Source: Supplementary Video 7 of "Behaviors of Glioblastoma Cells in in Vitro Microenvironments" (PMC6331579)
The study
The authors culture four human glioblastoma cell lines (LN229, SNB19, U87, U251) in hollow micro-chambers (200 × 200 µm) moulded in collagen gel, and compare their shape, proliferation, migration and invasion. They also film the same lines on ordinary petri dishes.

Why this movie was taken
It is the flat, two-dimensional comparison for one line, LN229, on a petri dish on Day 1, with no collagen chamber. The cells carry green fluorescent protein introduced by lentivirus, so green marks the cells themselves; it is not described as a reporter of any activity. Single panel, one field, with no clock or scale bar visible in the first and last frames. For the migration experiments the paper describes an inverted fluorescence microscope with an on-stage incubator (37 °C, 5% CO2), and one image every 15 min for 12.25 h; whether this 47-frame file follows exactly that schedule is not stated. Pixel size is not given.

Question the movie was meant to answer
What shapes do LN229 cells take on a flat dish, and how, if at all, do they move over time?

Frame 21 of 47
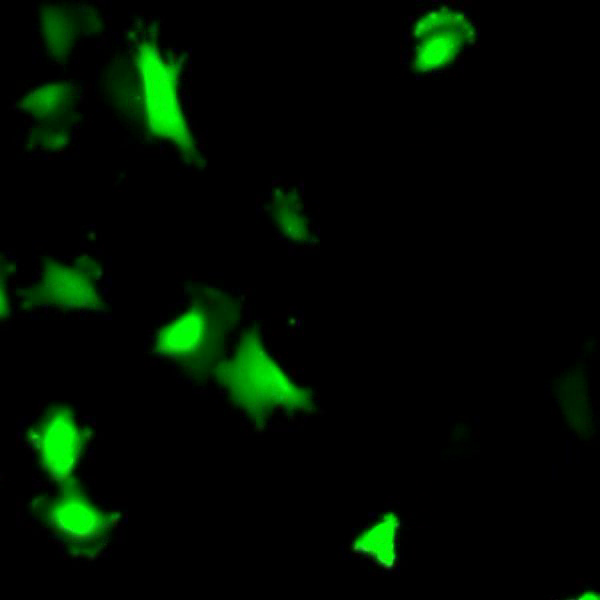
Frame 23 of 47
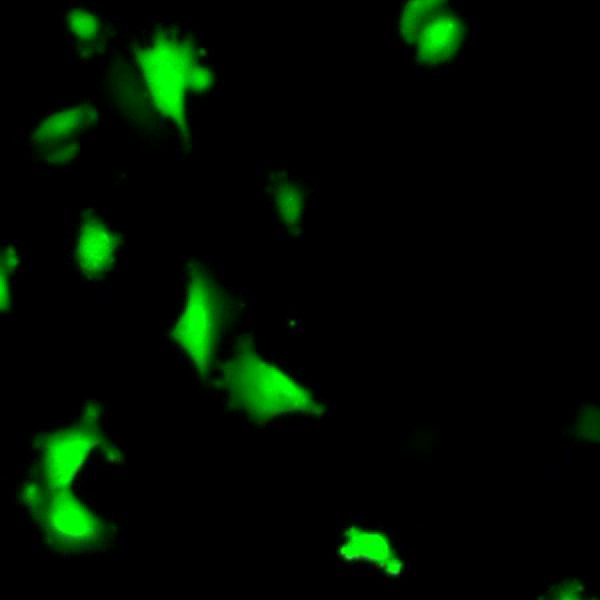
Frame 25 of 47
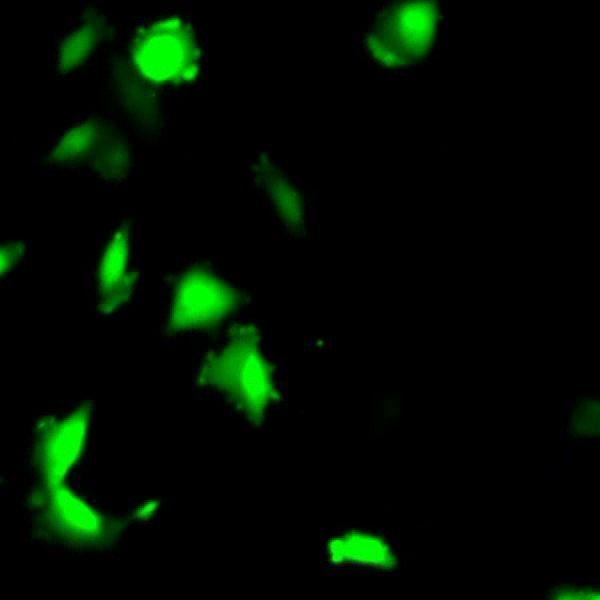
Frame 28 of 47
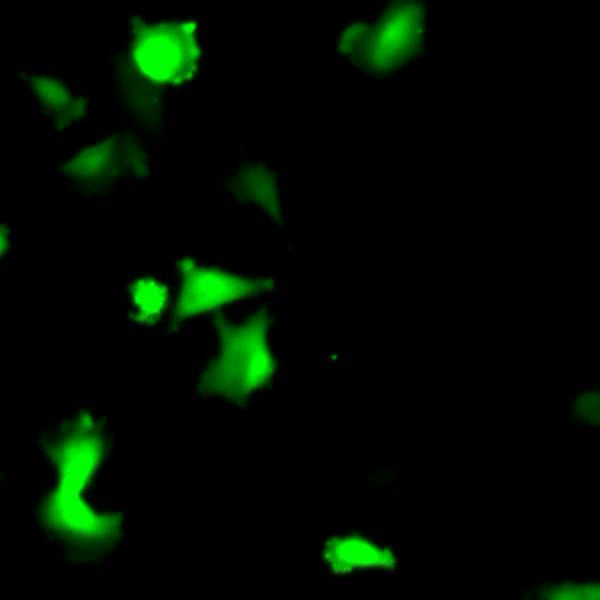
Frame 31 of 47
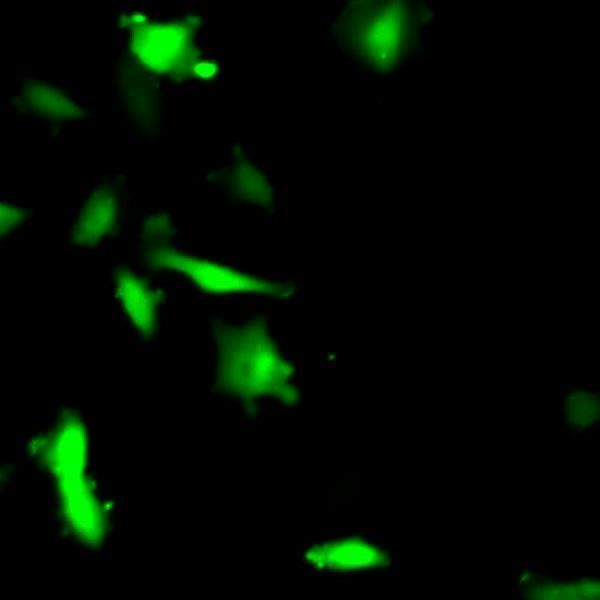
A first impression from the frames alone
A bright punctum, perhaps picked up from the dish, may be carried through mitosis and passed to one daughter. Seen: a small dot lies just ahead of this cell in frames 20-21. In frame 22 the cell's lobe covers about the same place and a bright punctum lies within its outline. A similar punctum appears in the cell in frames 23, 25 and 30. After division, one bright spot sits in the upper daughter in frames 38-41, with no equal spot in its sister. Established: a single large inclusion or lysosome can only go to one daughter. Inference: the cell may have internalised a particle (debris or a vesicle shed by another cell) and inherited it unequally. Continuity is not proven, because the spot is not visible in every frame and is hidden by saturation in the mitotic sphere. The notes do not mention it.

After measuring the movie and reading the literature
Bright speck in one daughter; pickup unproven
In one dividing brain-tumour cell only one daughter shows a small bright speck, but the speck cannot be followed through division and similar specks occur in other cells, so neither pickup from the dish nor inheritance is shown.

The decisive test cannot be run: the spot cannot be followed through frames 25-37, and there are no z-sections, raw data or organelle marker. Whether an LN229 cell picked up a dish particle and passed it to one daughter therefore remains open.

What is seen is one division. In the upper daughter a compact speck passes a strict test in 4 of 10 frames (39-41 and 43); the sister passes in 0 of 10. Before that, a faint dot lies outside cells in frames 19-21, where the neighbouring cell's tail tip had just been. It brightens about fivefold without general refocus. The lobe covers it in frame 22 and its site is empty in frames 26-28. A compact spot is then in the cell in frames 22 and 24; frames 23 and 30 fail the strict test.

Evidence cuts both ways. Against pickup, candidate spots jump 45-85 px after frame 24, saturation or rounding hides frames 32-37, and only 13 of 48 strict spots in the movie have a compact neighbour in an adjacent frame, so brief spots are common. A spot is also present in frame 20 while the dot is outside. Against my own reading, that frame-20 spot is elongated and lasts one frame; earlier spots in frames 6 and 10 are marginal or in a lobe; and none passes in frames 11-19. A prior inclusion is thus not demonstrated.

Comparison with other cells still favours an ordinary inclusion. Two other LN229 cells carry comparable spots with no visible pickup: one in 12 of 12 frames, one through most of frames 28-42. I did not count all cells. Cell-frames with interior spots, some of them ruffles, are 82/445 here, 43/204 in SNB19, 66/180 in U87 and only 5/225 in U251.

I put an ordinary inclusion at about 50%; its identity is inferred. Pickup is about 30%, and pickup with the same particle reaching the daughter about 10%. A protrusion tip joined by a strand hidden by the black clip is not excluded.

The source passages, whole supplementary text and every supplementary figure of the dish experiment do not mention it. The nearest known paper, PMC2535564, follows ingested particles into daughters; an aggresome going to one daughter, unequal nanoparticle inheritance, LN229 migrasomes and migrasome uptake are also known. A single object going to one daughter shows no bias. Only the unproven combination would be new, so interest is low.

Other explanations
1. Pickup of the dish dot (retraction-fibre remnant, migrasome-like vesicle or debris), inside or stuck outside: about 30% for pickup; about 10% that the same particle is the daughter's speck. For: lies on the neighbour's vacated path; gone when the cell leaves; punctum about 13 px away and similar in size in frame 22; no strict spot in frames 11-19. Against: only frames 22 and 24 pass strictly; 45-85 px jumps; hidden in mitosis; a weak frame-20 spot precedes contact.
2. Frame-22 to 30 spots are ruffles or folds, and the daughter's speck is separate: about 20%. For: only 13 of 48 strict spots persist to an adjacent frame; frames 25-29 are full of folds. Against: roundness 0.77 and 0.82 in frames 22 and 24, 0.70-0.85 in the daughter.
3. The dot is a protrusion tip joined by a strand below the black clip: not excluded.
4. Noise or compression: unlikely for frames 39-41 (strength 60-76, margins 42-65).
These overlap (pickup and a separate daughter inclusion can both hold), so they need not sum to one.

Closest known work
Nearest: PMC2535564 (opened): time-lapse of ingested beads and yeast in dividing macrophage-like cells; beads partition by chance, and single phagosomes can leave one daughter empty. Same: one particle to one daughter. Differs: fed particles, phagocytes, many events.
PMC1750924 (opened): one fluorescent aggresome goes to one daughter in O23 and HEK293 cells; polyglutamine aggregate.
PMC7671523 (opened): unequal nanoparticle inheritance, reviewed and modelled.
PMC10826056 (opened): LN229 and U87MG form migrasomes on retraction fibres; passages read show no uptake followed by mitosis.
PMC9023195 (opened): review; migrasomes are taken up by surrounding cells.
PMC8836802 (abstract only): asymmetric lysosomes in human neural stem cells.
Left as new: only the unproven combination, a neighbour's remnant taken up and then given to one glioblastoma daughter.

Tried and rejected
Loose DoG detection flagged ruffles; replaced by local-median residual plus ring test, then roundness. Gaussian-fit volumes (416 to 12,864) were too unstable to match dot with punctum. The reference-debris tracker jumped to other features, so no drift correction. Global refocus as cause of the dot's brightening: rejected. The claim that the frame-20 spot proves a prior inclusion was withdrawn: it fails the roundness test. Linking through frames 25-29 and 32-37 was not possible.

